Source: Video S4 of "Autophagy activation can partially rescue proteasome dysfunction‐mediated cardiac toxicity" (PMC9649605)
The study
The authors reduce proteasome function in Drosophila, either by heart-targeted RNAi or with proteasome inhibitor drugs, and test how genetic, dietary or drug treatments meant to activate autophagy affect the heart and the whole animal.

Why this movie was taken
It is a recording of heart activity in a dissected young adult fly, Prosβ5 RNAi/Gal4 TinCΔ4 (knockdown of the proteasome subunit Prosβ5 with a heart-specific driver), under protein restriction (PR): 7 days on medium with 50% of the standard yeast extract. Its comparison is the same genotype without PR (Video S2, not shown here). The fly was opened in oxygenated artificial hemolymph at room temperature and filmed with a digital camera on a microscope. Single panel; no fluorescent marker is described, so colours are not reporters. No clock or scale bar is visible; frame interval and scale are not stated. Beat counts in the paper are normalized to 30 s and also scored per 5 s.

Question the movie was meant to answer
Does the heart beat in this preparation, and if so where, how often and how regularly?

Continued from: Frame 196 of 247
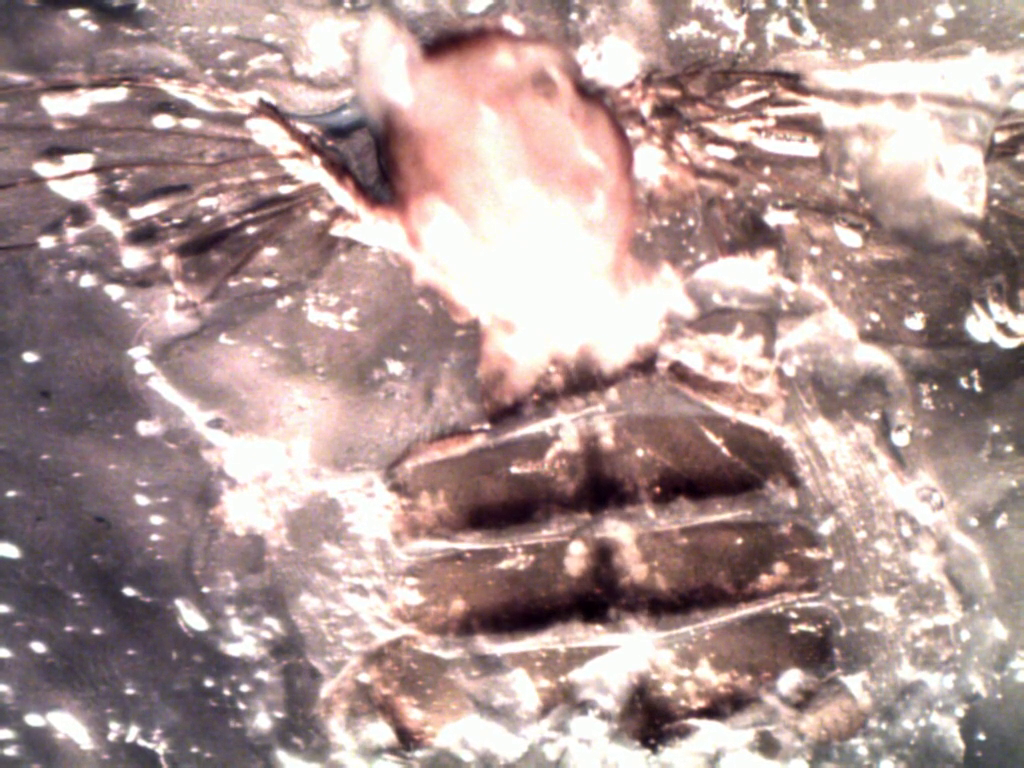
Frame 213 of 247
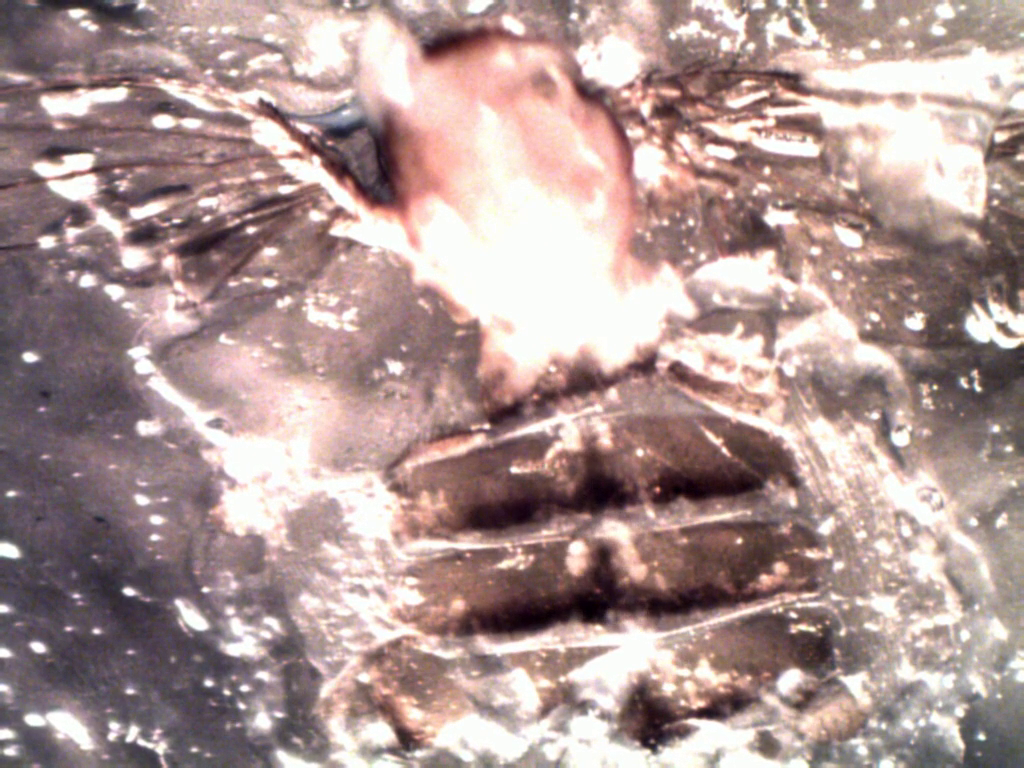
The heart beats near frames 197, 199, 201, 204, 206, 208 and 213. The pull shifts from the anterior cells at 197 to the tissue at the rear at 199 and 201, then repeats that shift from 206 to 208. Successive frames are probably sampling earlier and earlier parts of a wave that starts at the rear, since the beats come at slightly more than two-frame spacing.

Frames 209 to 212 show no clear pull, the most convincing rest so far. The five-frame interval equals about two beats, so either one contraction fell entirely between frames or the pacemaker skipped once. A strong beat at frame 213 shows that the cardiomyocytes remained excitable. The rhythm is therefore nearly regular with a possible dropped beat, rather than arrested or weak.

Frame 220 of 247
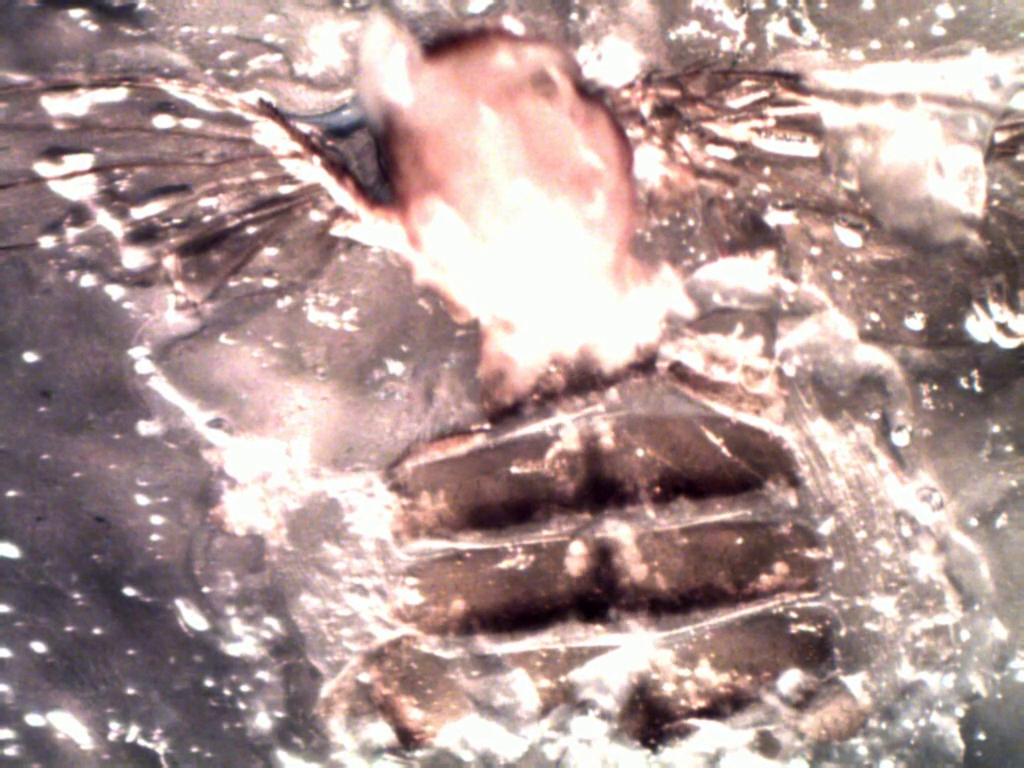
The heart beats strongly at frames 215 and 217 and weakly at 219. In the two strong beats, the second-segment cells and the tissue behind them move inward more than the cells near the thorax, and each pull is gone in the next frame. At 219 only the rear tissue moves slightly, as if the frame caught the first moment of a contraction.

That the rear leads at the start of a beat fits cardiomyocytes firing from posterior to anterior. Contraction at frame 217 comes only two frames after frame 215, yet the tube relaxes fully in the single frame between them, at frame 216. The Prosβ5-depleted muscle can therefore still relax quickly enough to keep up with its own pacemaker here.

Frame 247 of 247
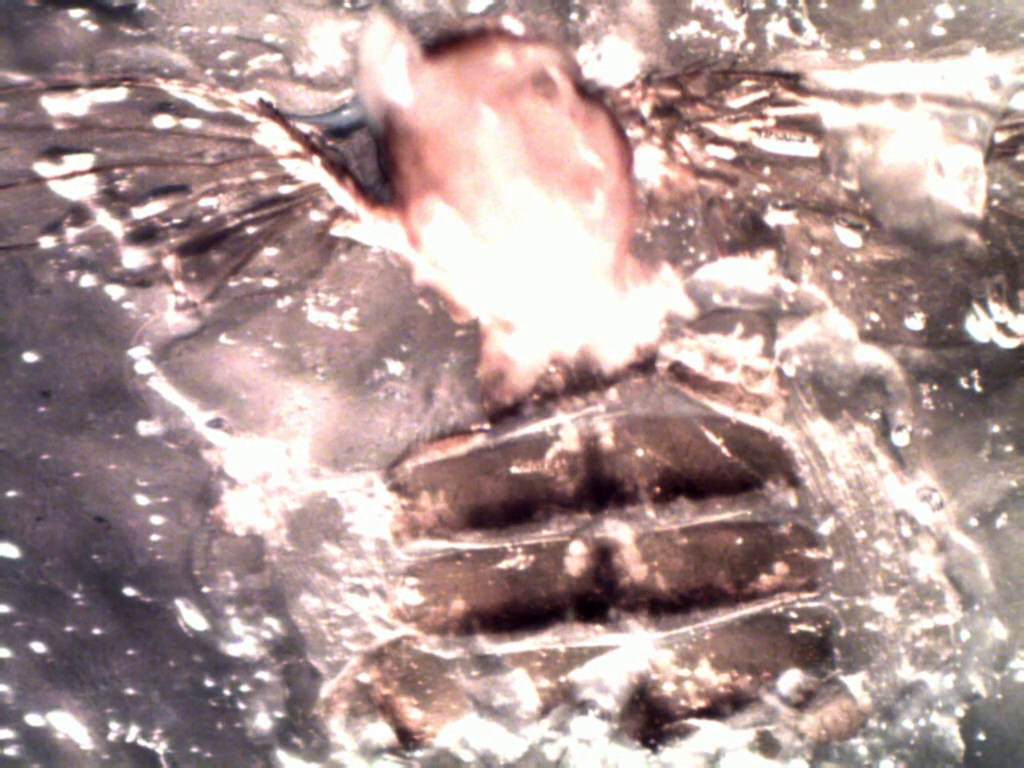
The heart ends the record still beating, with about twelve contractions near frames 222, 224, 226, 229, 231, 233, 235, 237-238, 240, 242, 244 and 246. No interval is longer than three frames, so this closing stretch is among the most regular. The strongest pulls move the cells by about as much as at the start.

At frames 238 to 242 mainly the anterior cells move, at 244 all levels do, and at 246 mainly the rear. That smooth slide fits coarse sampling of a forward-running wave better than a contraction wandering between segments.

About a hundred beats are visible over the whole record, at one per 2.3 to 2.5 frames. Beating is therefore preserved in this Prosβ5-depleted heart under protein restriction. Whether restriction, perhaps through autophagy, is the reason cannot be seen in one fly.

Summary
The heart beats throughout the record. At each beat the pale cells beside the midline, probably pericardial nephrocytes or fat body, are drawn inward from both sides and released by the next frame, while the tergites stay still. In other fly work the heart is a myogenic tube whose circular myofibrils shorten, and a Pericardin-rich matrix ties it to the pericardial cells (PMC3708815), so their motion reports its pull. Each side moves only about a third of a percent of the tergite's width.

About a hundred contractions are visible in 247 frames. They come every 2.5 frames at first and every 2.3 frames in the second half, with a few gaps of four or five frames. Their strength does not fade. The tissue behind the second segment usually moves slightly before the cells near the thorax, so the wave probably runs toward the head. Prosβ5 depletion has not stopped the cardiomyocytes; neither protein damage nor autophagy is visible.

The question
Yes, the heart beats. The motion is seen from the thorax-abdomen junction, where the conical chamber should lie, through both exposed anterior segments to the tissue behind them. The rhythm is nearly regular. The longest intervals, after frames 124, 174, 190 and 208, last about two beats, and some contain a faint pull, so they may be beats that fell between frames rather than skips. Rate in seconds is unknown because no clock is shown. If the period is near the 0.5 s of young control flies in another study (PMC5242305), the record lasts about 50 s, not the few seconds ordinary video rate would give. Sampling this coarse cannot time contraction and relaxation, and could hide extra beats.

In Video S2, the same genotype without restriction, midline motion comes in bursts, about frames 37-148 and 217-273, separated by quiet stretches of 36 frames or more. This restricted fly never pauses beyond five frames. The difference fits a benefit of protein restriction, but it is one fly each, from differently exposed preparations.

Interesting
First, the two diets may differ mainly in pausing. Without restriction the visible heart goes quiet for dozens of frames and then restarts, so its muscle can still contract; pacemaker failure or blocked conduction is a likely cause. Confidence is moderate for the pauses and low for the cause. Cardiac calcium imaging and pacing during a pause would separate them.

Second, the beats become about a tenth more frequent after roughly frame 107. Warming, drift of the pacemaker or recovery from dissection could explain it. I am fairly sure of the change as sampled, but not of its cause. Faster filming at controlled temperature would test it.

Third, the rear tissue leads the anterior cells by roughly a quarter of a frame on average, with no sustained reversal seen, whereas intact flies switch direction periodically (PMC5362267). Cutting the heart's nerve supply during dissection may leave one posterior pacemaker in charge. Confidence is low to moderate, because hidden beats could make the order appear reversed. Filming at 100 frames per second or more would settle it.

